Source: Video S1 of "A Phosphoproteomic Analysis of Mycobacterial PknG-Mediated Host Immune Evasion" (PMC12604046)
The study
The authors infect RAW 264.7 mouse macrophages with Mycobacterium bovis BCG, either wild type or lacking the protein kinase PknG, and compare host protein phosphorylation early in infection.

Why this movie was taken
It is a live-cell check of the infection conditions used for the proteomics. Only wild-type BCG carrying GFP is stated for the live imaging, added at a multiplicity of infection of 4 to macrophages grown to about 70% confluence in a glass-bottom dish. Single panel: transmitted light (grey) shows the macrophages, which carry no stated fluorescent label; green is GFP in the bacteria. Zeiss 880 confocal, 63x/1.4 oil objective. Imaging began 8 min after infection; the printed clock, read as h:min:s, runs from 00:08:00 to 01:12:31 over 50 frames, about 79 s apart if evenly spaced. No scale bar is visible in the frames shown. Whether free bacteria were washed away during filming is not stated.

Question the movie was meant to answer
Where are the green bacteria relative to the macrophages, and does this change over the first hour or so of infection?

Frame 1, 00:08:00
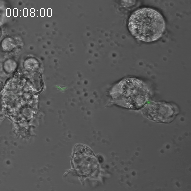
RAW 264.7 macrophages are meeting BCG at the contact stage of infection. A macrophage normally catches a mycobacterium with surface receptors (complement, mannose and other pattern-recognition receptors), pushes actin-driven membrane around it and closes it into a phagosome. That phagosome would usually acidify and fuse with lysosomes. From other work, pathogenic mycobacteria and BCG stall this maturation, and secreted PknG is one of the factors implicated. Receptor binding and uptake also set off host kinase signalling, which the proteomics samples. This movie can test only whether and when bacteria reach the cells; it does not report phagosome maturation or phosphorylation.

At 8 min, few bacteria are in view despite an MOI of 4, probably because many are out of the focal plane or unevenly spread. One GFP-positive group, a bent line that suggests a few rods clumped end to end, lies free between the left-hand macrophage cluster and the central pair. A second, compact GFP spot sits where the two central macrophages touch; a single plane cannot say whether it is bound or already engulfed. The lower macrophage extends thin protrusions, so it is adherent and probing its surroundings, whereas the smooth spherical cell is poorly spread, perhaps mitotic or loosely attached.

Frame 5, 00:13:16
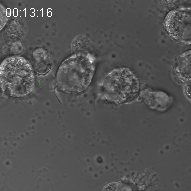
The macrophages are highly mobile, so contact with BCG depends on cells moving as well as on bacteria arriving. A new macrophage enters between the left cluster and the central pair, covering over half its diameter per frame interval with thin spikes at its leading side, while other cells move in different directions past fixed background specks. That argues against stage drift or one uniform current. Crawling probably contributes, but this is fast for macrophages, so loose attachment may also help.

The GFP-positive bacteria between the central pair stay at the cell junction as the pair shifts, which favours attachment over chance overlap; engulfment remains unproven. Their signal is barely visible by 13:16, more likely from leaving the focal plane than from bacterial death. The smaller partner swings about this contact and briefly blurs, suggesting it is weakly anchored to the glass.

The free clump shifts and fades from view. Faint GFP now lies beside the left macrophage, which has rounded up, but I cannot establish that it is the same clump.

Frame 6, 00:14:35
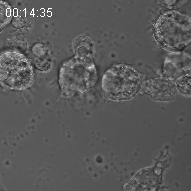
The macrophages keep reshaping their edges and contacts, but no clear GFP-positive bacterium remains in this plane. The faint GFP beside the left macrophage is gone after one interval, and none appears inside that cell. A thin streak, seen almost only by transmitted light, now lies about a third of a cell diameter further off, in the gap between that macrophage and the newcomer. It is probably the same bacteria drifting just out of the thin fluorescent section; that points away from uptake. Specks on the glass are as sharp as before, so the bacteria changed height rather than the focus.

The newcomer has nearly stopped and now shows a faint, thin skirt below its body, probably a lamella spreading on the glass; the cell may be gaining adhesion. The smaller partner of the central pair has changed from a smooth, compact body to a broader, granular one that reaches the right-hand cluster, consistent with spreading or with settling lower. The lower macrophage advances and pushes a ruffled, vacuole-bearing arm ahead, probably by actin polymerisation. Fine spikes on the left and upper-right macrophages could be filopodia or retraction fibres. Such surface activity could capture bacteria, but none is seen being caught here.

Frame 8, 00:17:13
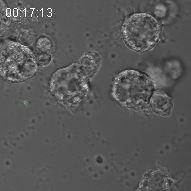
The BCG in view is still extracellular. A faint, streak-like GFP signal appears below the left macrophage at 15:54 and is a compact spot about a third of a cell diameter away by 17:13, touching no cell. The same clump probably drifted and turned through the plane, which supports bacteria leaving focus rather than being engulfed.

The macrophages' contacts with one another and with the glass are short-lived. The upper-right macrophage leaves its cluster and moves toward the centre, spikes at its front, while cells left behind blur as if lifting off the focal plane. The small partner rounds up and loses contact with that cluster but stays joined to the central macrophage, suggesting a firmer bond there. The lower macrophage withdraws its vacuole-bearing arm and raises new ruffles and spikes, probably through actin turnover and contraction.

The newcomer's skirt disappears as the cell moves on, so my suggestion of growing adhesion looks wrong.

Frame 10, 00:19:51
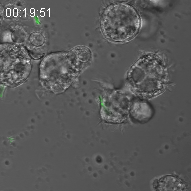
BCG now appears to be making contact with macrophages, the strongest sign of capture so far. At 18:32 a branched GFP-positive clump lies just outside the central group while a blurred macrophage comes into focus beside it. By 19:51 that cell sits sharply in the plane, and a bent GFP line runs from its edge inward over its body, fading at the inner end. The macrophage has probably met and bound the clump, perhaps starting to draw it in by actin-driven engulfment. Bacteria lying on or under the cell would look the same, and the clump's changed shape leaves its identity uncertain.

Paired GFP-positive rods below the left macrophage end up at its lower edge, consistent with binding. A third group above the left cluster and the faint, drifting clump remain free, so contact is uneven across the field.

The macrophage beside the left cluster throws out a spiked fan, then withdraws most of it while moving closer; actin-based probing is likely, but this fan catches no visible bacteria.

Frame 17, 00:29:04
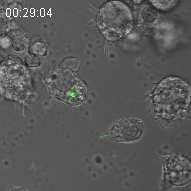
The macrophage that met the clump has very probably engulfed it, making this the best evidence of uptake so far. At 21:10 the GFP-positive bacteria still project past its spiky upper edge; one interval later they lie wholly within its outline. They then travel with the cell for about a body diameter, first bunched, then strung out, and by 29:04 gathered in its granular trailing part. Actin-driven membrane closure followed by transport of the phagosome could explain this, although bacteria stuck to the surface and swept rearward by membrane flow are not excluded. The cell stays active: at 25:07 a long thin process reaches toward or touches the left macrophage and is gone by 26:26, and at 29:04 a broad ruffle rises at the end away from the bacteria.

Infection may be under way elsewhere. The paired rods had reached the limit of view with the left macrophage, so their loss by 22:29 cannot show release. GFP reappears at that cell's upper margin at 25:07 and shifts with the margin through 27:45; it could be the same bacteria carried by the cell or others passing. The former round partner separates and becomes oval. A rod touches its tip at 29:04, possibly the one free below it at 27:45, an early contact at most.

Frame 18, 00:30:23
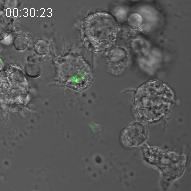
The infected macrophage keeps its bacterial cargo while it crawls on, which strengthens the case for uptake. It moves about a third of its length toward the upper macrophage, and the GFP-positive bacteria move with it, still a bright bunch with a trailing string in the granular rear. Bacteria held in phagosomes would behave this way, though firm surface attachment is not excluded. The broad ruffle at its front is gone and thin spikes stand there instead, showing fast turnover of protrusions, probably actin-driven.

The rod at the oval cell's tip did not stay bound: that cell has rounded up against the right macrophage with no GFP on it, so the contact I noted was brief or only apparent. A branched GFP-positive clump now lies free in the gap, its origin unclear. At the limit of view, GFP now lies just off the left macrophage's upper margin as that cell shifts away, so any hold there was loose.

Beside the upper macrophage, a cell with a large smooth, vacuole-like region comes into focus with a faint rod at its margin, possibly a new contact. The lower macrophage stretches an arm to the rounded cell and trails a narrow tail, as a crawling cell would.

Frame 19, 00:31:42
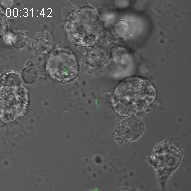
The infected macrophage has pulled in its spikes and rounded up around its bacterial cargo, probably as cortical actomyosin contracts and adhesion loosens. The GFP-positive bacteria stay well inside its now smooth outline through this change of shape, which further favours uptake, though bacteria on its upper or lower surface would look similar. Their signal is smaller and dimmer, more likely because some left the focal plane than because they were digested within 79 s.

The upper and right macrophages and the cells between them all shift toward the left cluster while specks on the glass stay put. Weak attachment plus fluid flow or mutual pulling explains this better than independent crawling, so I probably credited crawling too much. The lower macrophage resists, held by its tapered tail, but retracts its arm and loses the rounded cell.

The vacuole-like region and its marginal rod are no longer visible, leaving that contact unconfirmed. A thin GFP-positive line in the gap, perhaps the branched clump turned, remains extracellular.

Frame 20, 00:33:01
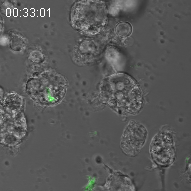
The infected macrophage still carries its BCG, and the GFP signal recovers strongly, to near its earlier level, as the cell moves most of a body diameter and re-forms a ruffled edge. This supports my reading that the earlier dimming came from bacteria leaving the plane, not digestion. The bacteria remain a bright bunch with a string reaching inward, as phagosomal cargo could, although surface attachment is still possible.

A larger GFP-positive clump enters from below, beside a macrophage extending a pointed protrusion. The clump lies outside the cell body. The main protrusion points past it, but a thin spike from the cell's flank reaches toward it and nearly meets it. This is proximity or a first filopodial contact, not uptake. The free bacteria in the gap shift and fade. More GFP appears beside a cell at the right.

The lower macrophage compacts around its thin tail, probably through actomyosin contraction against a remaining adhesion. The oval cell separates from the right macrophage. Left-hand cells move down while the upper macrophage moves up, so one uniform current cannot explain these movements.

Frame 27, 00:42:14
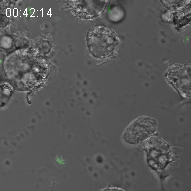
The infected macrophage keeps its BCG until it crawls out of view, and the cargo now rearranges inside it. The GFP-positive bacteria split into two groups at 34:20, and at 35:39 one curves around a bright, vacuole-like body. The two stay roughly a quarter to a third of a cell length apart through 39:36, while the cell narrows, grows spikes and throws out a looped protrusion. Such steady spacing favours two separately held groups, perhaps in separate phagosomes, over one clump merely seen from a new angle, but compartment identity remains unknown. Some 18 min of shared travel with little net loss of GFP makes uptake very likely.

The large clump did not stay with the macrophage bearing the pointed protrusion, so that possible contact is unsupported. GFP beside the tailed macrophage at 36:58 is likewise brief, and a free clump drifts through the gap. A faint streak near the upper macrophage's edge at 40:55 and 42:14 may be a new contact.

The tailed macrophage swings and reshapes about an almost fixed tail, probably its strongest adhesion. A large macrophage joins the left-hand group, its hooked protrusion thinning, with no clear bacteria inside.

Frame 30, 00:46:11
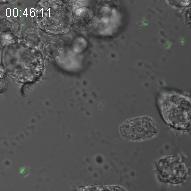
The macrophages are again touching BCG without clearly engulfing it. The GFP-positive rod I linked to the upper macrophage lies in the gap beside a smooth sphere at 43:33, so a new contact there looks doubtful. A rod, possibly the same one, touches the lower margin of the round central macrophage at 44:52. That cell then swings into the left-hand group, still joined to the sphere, and blurs as if lifted off the glass, so the rod's fate is hidden. A small GFP spot passes over the left-hand cells at 44:52 but appears to move on about half a cell diameter per interval, as free bacteria do. Several clumps remain free.

The tailed macrophage separates from the oval cell, loses its tail and rounds up as it moves away. Its strongest adhesion has probably released under actomyosin tension. The oval cell only rotates in place, suggesting firmer anchorage. On the large left-hand macrophage, the hooked protrusion swells into a rounded lobe that persists. Pressure-driven blebbing is possible, but blebs in other cells often retract within a minute or two (PMC4632591), so a membrane fold is equally plausible.

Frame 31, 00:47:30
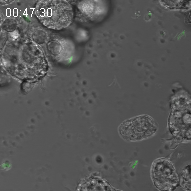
The round macrophage that swung into the left-hand group may still be holding a BCG rod. A bright GFP-positive rod now overlaps its lower margin, where only a faint streak lay just outside at 46:11. This may be the rod that touched it at 44:52, which would favour binding over a passing collision. However, the rod is sharp while the cell is blurred, so the two may lie at different heights; attachment beneath the cell, or mere overlap, is as plausible as engulfment. Above the left-hand cells, the small spot and a longer streak seen at 46:11 are replaced by one elongated GFP signal, more likely the free streak drifting than a bound spot. Other bacteria drift free, including a rod below the oval cell.

The right macrophage narrows and shows a lobe at one end and thin fibres at the other, probably through cortical contraction and partial detachment. The cell below it becomes oval with a fine process pointing toward it. The large left-hand macrophage keeps its lobe among thin spikes, making a short-lived bleb less likely.

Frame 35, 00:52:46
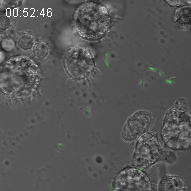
BCG is again passing between macrophages more often than it is being held, and the rod I thought the round macrophage might hold now looks unbound. It lies over the blurred cell, inward of its margin, at 48:49, reaches the opposite edge as two spots at 50:08, and by 51:27 a clump, perhaps the same bacteria, is free. Crossing the cell from one side to the other fits bacteria sliding over or under it better than engulfment. The sharply focused cell now there, probably the same macrophage settling, shows no clear GFP; by 52:46 it has fine spikes and a thin rim, consistent with renewed actin-driven adhesion.

The large left-hand macrophage loses its lobe after 50:08 and bears a broader fringe of spikes, so the lobe was a temporary bleb or fold.

A new candidate contact forms below: GFP-positive bacteria lie at the lower macrophage's outer edge at 51:27 and 52:46, and others sit at its junction with an arriving cell. That cell also presses against the oval one, which tilts. Bacteria may be trapped between cells, but uptake is not shown. Several others remain free.

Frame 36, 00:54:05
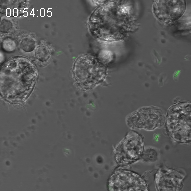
BCG is still mostly outside the macrophages, and contacts keep breaking as the cells move. The GFP-positive bacteria at the junction of the lower macrophage and the arriving cell are gone after that cell swings aside, so lasting entrapment there is unsupported. A clump now lies free between the arriving, oval and right macrophages, possibly the same bacteria. Faint GFP persists at the lower macrophage's outer margin, now near or just within its outline; binding remains possible, but this is too weak to call uptake.

The round central macrophage moves toward where a free rod lay, but the rod is no longer visible and no GFP appears inside the cell. It may have drifted away or be hidden near the blurred sphere now alongside. A separate small GFP spot touches or nearly touches the cell's opposite edge, a new candidate contact.

The large left-hand macrophage loses most of its spiky fringe, probably through filopodial retraction, though a change in focal height could contribute. The oval cell turns to meet the right macrophage, so its anchorage still permits pivoting.

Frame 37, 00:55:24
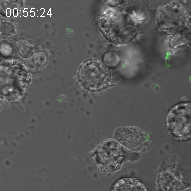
BCG is making new contacts with macrophages, mostly because moving cells reach bacteria that are already nearby. The oval cell leaves the right macrophage and slides against the arriving cell. A GFP-positive streak now lies just inside its far end, close to where the free clump was at 54:05. The cell probably swept onto that clump, so binding or early engulfment is possible, but overlap above or below the cell would look the same. At the upper right, a bright branched clump meets the tip of a granular cell with most of its length still outside, so this is at most attachment. GFP over the blurred cell beside the small sphere is sharper than that cell, suggesting different heights.

The round central macrophage no longer has GFP at its edge, so that candidate contact is unsupported. It lengthens a pointed process on its other side, while the lower-right macrophage spreads a broad ruffled fan, both probably actin-driven; neither visibly catches bacteria.

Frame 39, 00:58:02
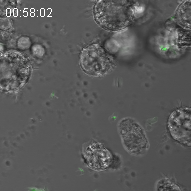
A second macrophage is now probably capturing BCG, at the upper right. At 55:24 most of the branched clump hung outside the granular cell's tip. By 56:43 part of it lies over the cell's edge with one bright rod still projecting, and by 58:02 all its visible GFP falls within the cell's outline. Receptor binding followed by actin-driven engulfment would give this outside-to-inside order, but the cell body also shifts and comes partly into focus, so it may simply have rolled over bacteria stuck to its surface. Continued shared travel would help decide. Beside it, separate rods that lay just off the neighbouring round macrophage at 56:43 reach the cleft between the two cells by 58:02.

GFP beside the small sphere, over the blurred cell, is faint but keeps its place on that side of the sphere as the pair moves, a possible attachment.

The oval cell did not keep its streak: it pivots away from the arriving cell and shows no GFP by 56:43, while a faint clump lies free between it and the right macrophage, so my suggestion of binding there is unsupported. The central macrophage withdraws its pointed process by 56:43, then shows fine spikes, and the lower-right cell loses its ruffled fan, consistent with rapid actin turnover.

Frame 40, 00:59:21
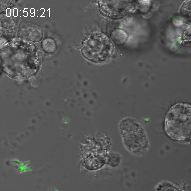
The upper-right macrophage still carries its BCG, which modestly strengthens the case for capture. The cell shifts away from the centre and the GFP-positive bacteria move a similar distance with it, staying within its outline as a bright spot and a fainter group. Bacteria merely stuck to the glass would have stayed behind. However, the bacteria are sharper than the blurred cell body and have changed position within it, so attachment to its surface is as plausible as a phagosome. The separate rods stay in the cleft between this cell and its round neighbour.

A bright GFP spot now lies where the small sphere meets the blurred cell. It may be the bacteria seen beside the sphere since 55:24, now on another side of it, which would suggest attachment rather than a new arrival. Most other bacteria remain free, including a large branched clump in the lower left; such clumping is common in mycobacteria, whose waxy envelopes adhere, and makes the bacterial dose per cell uneven.

The former arriving cell puts out a dense ruffled, spiky surface, probably by actin polymerisation, while its side bulge becomes a rounder lobe. The GFP spot beneath it stays outside. The oval cell barely moves, consistent with firmer anchorage.

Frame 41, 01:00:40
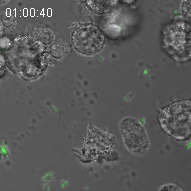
BCG capture by the upper-right macrophage now looks doubtful: the cell comes into sharp focus, yet no GFP-positive bacteria remain within its visible outline. A bright GFP spot lies free below it, possibly the same bacteria shed from its surface, although deeper cargo may simply be outside the thin plane. My case for capture from shared travel was therefore too strong. The other rods, in the cleft between this cell and its round neighbour, do persist, now for a third frame; they look tethered or wedged there rather than engulfed.

Contacts continue elsewhere. GFP stays where the small sphere meets the blurred cell as the sphere shifts, consistent with bacteria held between them. The clump near the oval cell now touches its edge while that cell stays put, so the bacteria moved to the cell. New GFP also lies at the right macrophage's lower margin. None is shown entering. Several clumps enter from the lower left, so the free supply persists past an hour.

The former arriving cell becomes angular, with a pointed process and finger-like projections, and its lobe flattens, probably through actin-driven protrusion and spreading; the GFP beneath it remains outside.

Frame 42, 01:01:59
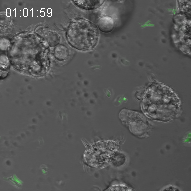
BCG contacts are breaking as the macrophages move, so most of the bacteria in view remain extracellular past an hour. The right macrophage shifts about half a body diameter and presses against the oval cell, but the GFP-positive bacteria at its lower margin stay near their old position; that contact was not firm binding. The clump at the oval cell's edge is also gone, and a two-spot clump, perhaps the same bacteria, lies free beyond its upper end. GFP no longer marks the sphere's junction with the blurred cell, weakening my suggestion that bacteria were held there; a branched clump of uncertain origin floats nearby. One contact does last: the rods between the upper-right macrophage and its neighbour remain at that margin for a fourth frame.

The oval cell becomes wedge-shaped and shorter. Its lower end moves about half a body length and its upper end about half as far the same way, so it slides as it shortens. Contraction, or a push from the right macrophage, would explain this, and its anchorage is not firm. The former arriving cell withdraws its pointed process and rounds up, its flattened lobe again spherical, probably as actomyosin tension overtakes protrusion. Finer spikes remain, but none visibly holds bacteria.

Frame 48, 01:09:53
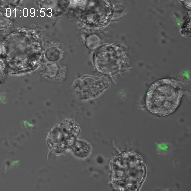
The right macrophage may now hold a trace of BCG after a squeeze between two cells. A GFP-positive bacterium or small clump appears at its junction with the oval cell at 01:05:56 and lies between them at 01:07:15. After the cells part, most GFP there lies free in the gap, probably the bacteria left behind, while a small spot sits just inside the right macrophage's edge at 01:08:34 and 01:09:53, moving with it. Binding or early uptake fits, but so does surface attachment.

At the upper right, GFP drops out of the plane at 01:03:18, then stays at the spiky macrophage's edge from 01:04:37, close to where the cleft rods lay earlier. At 01:09:53 it shifts as that cell draws back. If these are the same bacteria, they have been tethered for over 10 min without visible entry. Most other bacteria remain free.

The oval cell transfers its contact to the central macrophage, which has left the left-hand group with the sphere alongside. I overestimated the oval cell's anchorage.

Beside the large left-hand macrophage, two small rounded bodies develop broader, ruffled skirts, probably thin lamellae spreading, though membrane blebbing is possible; neither visibly retains bacteria. The former arriving cell's lobe persists and turns granular, favouring a cytoplasm-filled extension or attached small cell over a brief bleb.

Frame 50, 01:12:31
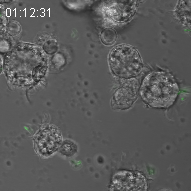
BCG ends this recording still mostly outside the macrophages. The right macrophage loses the small GFP spot at its inner edge by 01:11:12 as it reshapes and moves toward its neighbours, so that possible uptake is unsupported; the spot may have detached or left the plane. A GFP-positive streak now touches its opposite, spiky margin, perhaps the nearby free clump, so this is a new contact at most. A large clump meets the lower macrophage's edge at 01:11:12 but lies faint and just outside as that cell shifts away. At the upper right, the bright streak shifts again as the macrophage draws back and ends at the lower margin of the cell body there. Staying at that margin supports a tether, though the cells are partly out of view and no entry is seen.

The central macrophage's thin process reaches the right cell before the two meet, probably aiding adhesion, and both now abut the oval cell.

Over the hour, contacts were frequent and mostly brief; the macrophage followed from about 21 to 39 min remains the only strong case for uptake, and the upper-right streak the longest external contact. One thin plane may miss others.

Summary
Macrophages normally capture mycobacteria through surface receptors, enclose them with actin-driven membrane and hold them in phagosomes. Here the first steps, meeting and touching BCG, were common, but lasting capture was rare. At 8 min one GFP-positive group was free and another lay at a junction between two cells. From 18:32 to 21:10 a clump met a macrophage, and one frame later it lay within the cell's outline. It travelled with that cell until about 39:36, through rounding (31:42) and new protrusions; its GFP dipped to about a quarter in one frame and then recovered. From 34:20 it formed two groups that kept a steady spacing.

Other apparent captures did not last. The best of these, at the upper right (56:43 to 59:21), was lost by 01:00:40. Rods beside the same cells stayed at a cell margin in nearly every frame from 58:02 to the end, probably tethered but not seen to enter. The macrophages extended and withdrew ruffles and spikes within minutes, probably by actin turnover and contraction. Many shifted faster than crawling readily explains, so weak adhesion and fluid motion probably both made and broke contacts. At 01:12:31 most visible bacteria were still outside cells.

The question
The movie answers this partly. Most visible bacteria are outside macrophages throughout, free or touching cells. Location clearly changes for one clump, from outside to very probably inside one macrophage between about 18:32 and 22:29. The supply also changes: GFP-positive groups in view rise from one or two per frame in the first 12 min to about seven in the last 25, mostly free, as bacteria probably settle into the plane. I see no steady shift of the population from outside to inside here. Other fields of the same study show that this field under-represents uptake: in Video S3 about three macrophages carry GFP within their outlines at the end, and in Video S5 one keeps a large mass for most of the hour. One plane, without a membrane or outside-bacteria stain, cannot separate engulfed from overlying bacteria or count hidden cargo. The movie says nothing about PknG, phagosome maturation or phosphorylation.

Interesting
1. Contact greatly outnumbers lasting capture in this field. If this is general, the early phosphoproteome could mix signals from touched, infected and bystander cells. I am fairly sure of the pattern here, but Video S3 warns against generalising. Test it with z-stacks, inside/outside staining and sorting by GFP before proteomics.

2. BCG often appears as clumps, and the one strong uptake involved a clump. Clumping could give a few cells large doses and leave others uninfected despite an average MOI of 4; in Video S2 two macrophages appear to share one clump. Dose form can matter: in human macrophages, one large M. tuberculosis aggregate is more cytotoxic than similar numbers in small ones (PMC5319838). I am confident of the clumping but not of its effect on uptake. Compare dispersed and clumped inocula, counting bacteria per cell.

3. The engulfed bacteria split into two groups that stay a quarter to a third of a cell length apart from 34:20 to 39:36, one curving around a vacuole-like body at 35:39. The steady spacing favours two separately held groups over one clump turning in the plane, but a clump spread around a spacious vacuole is still possible. Confidence is moderate for two groups and low for separate phagosomes. Image in three dimensions with membrane, LAMP1 and acidity markers.

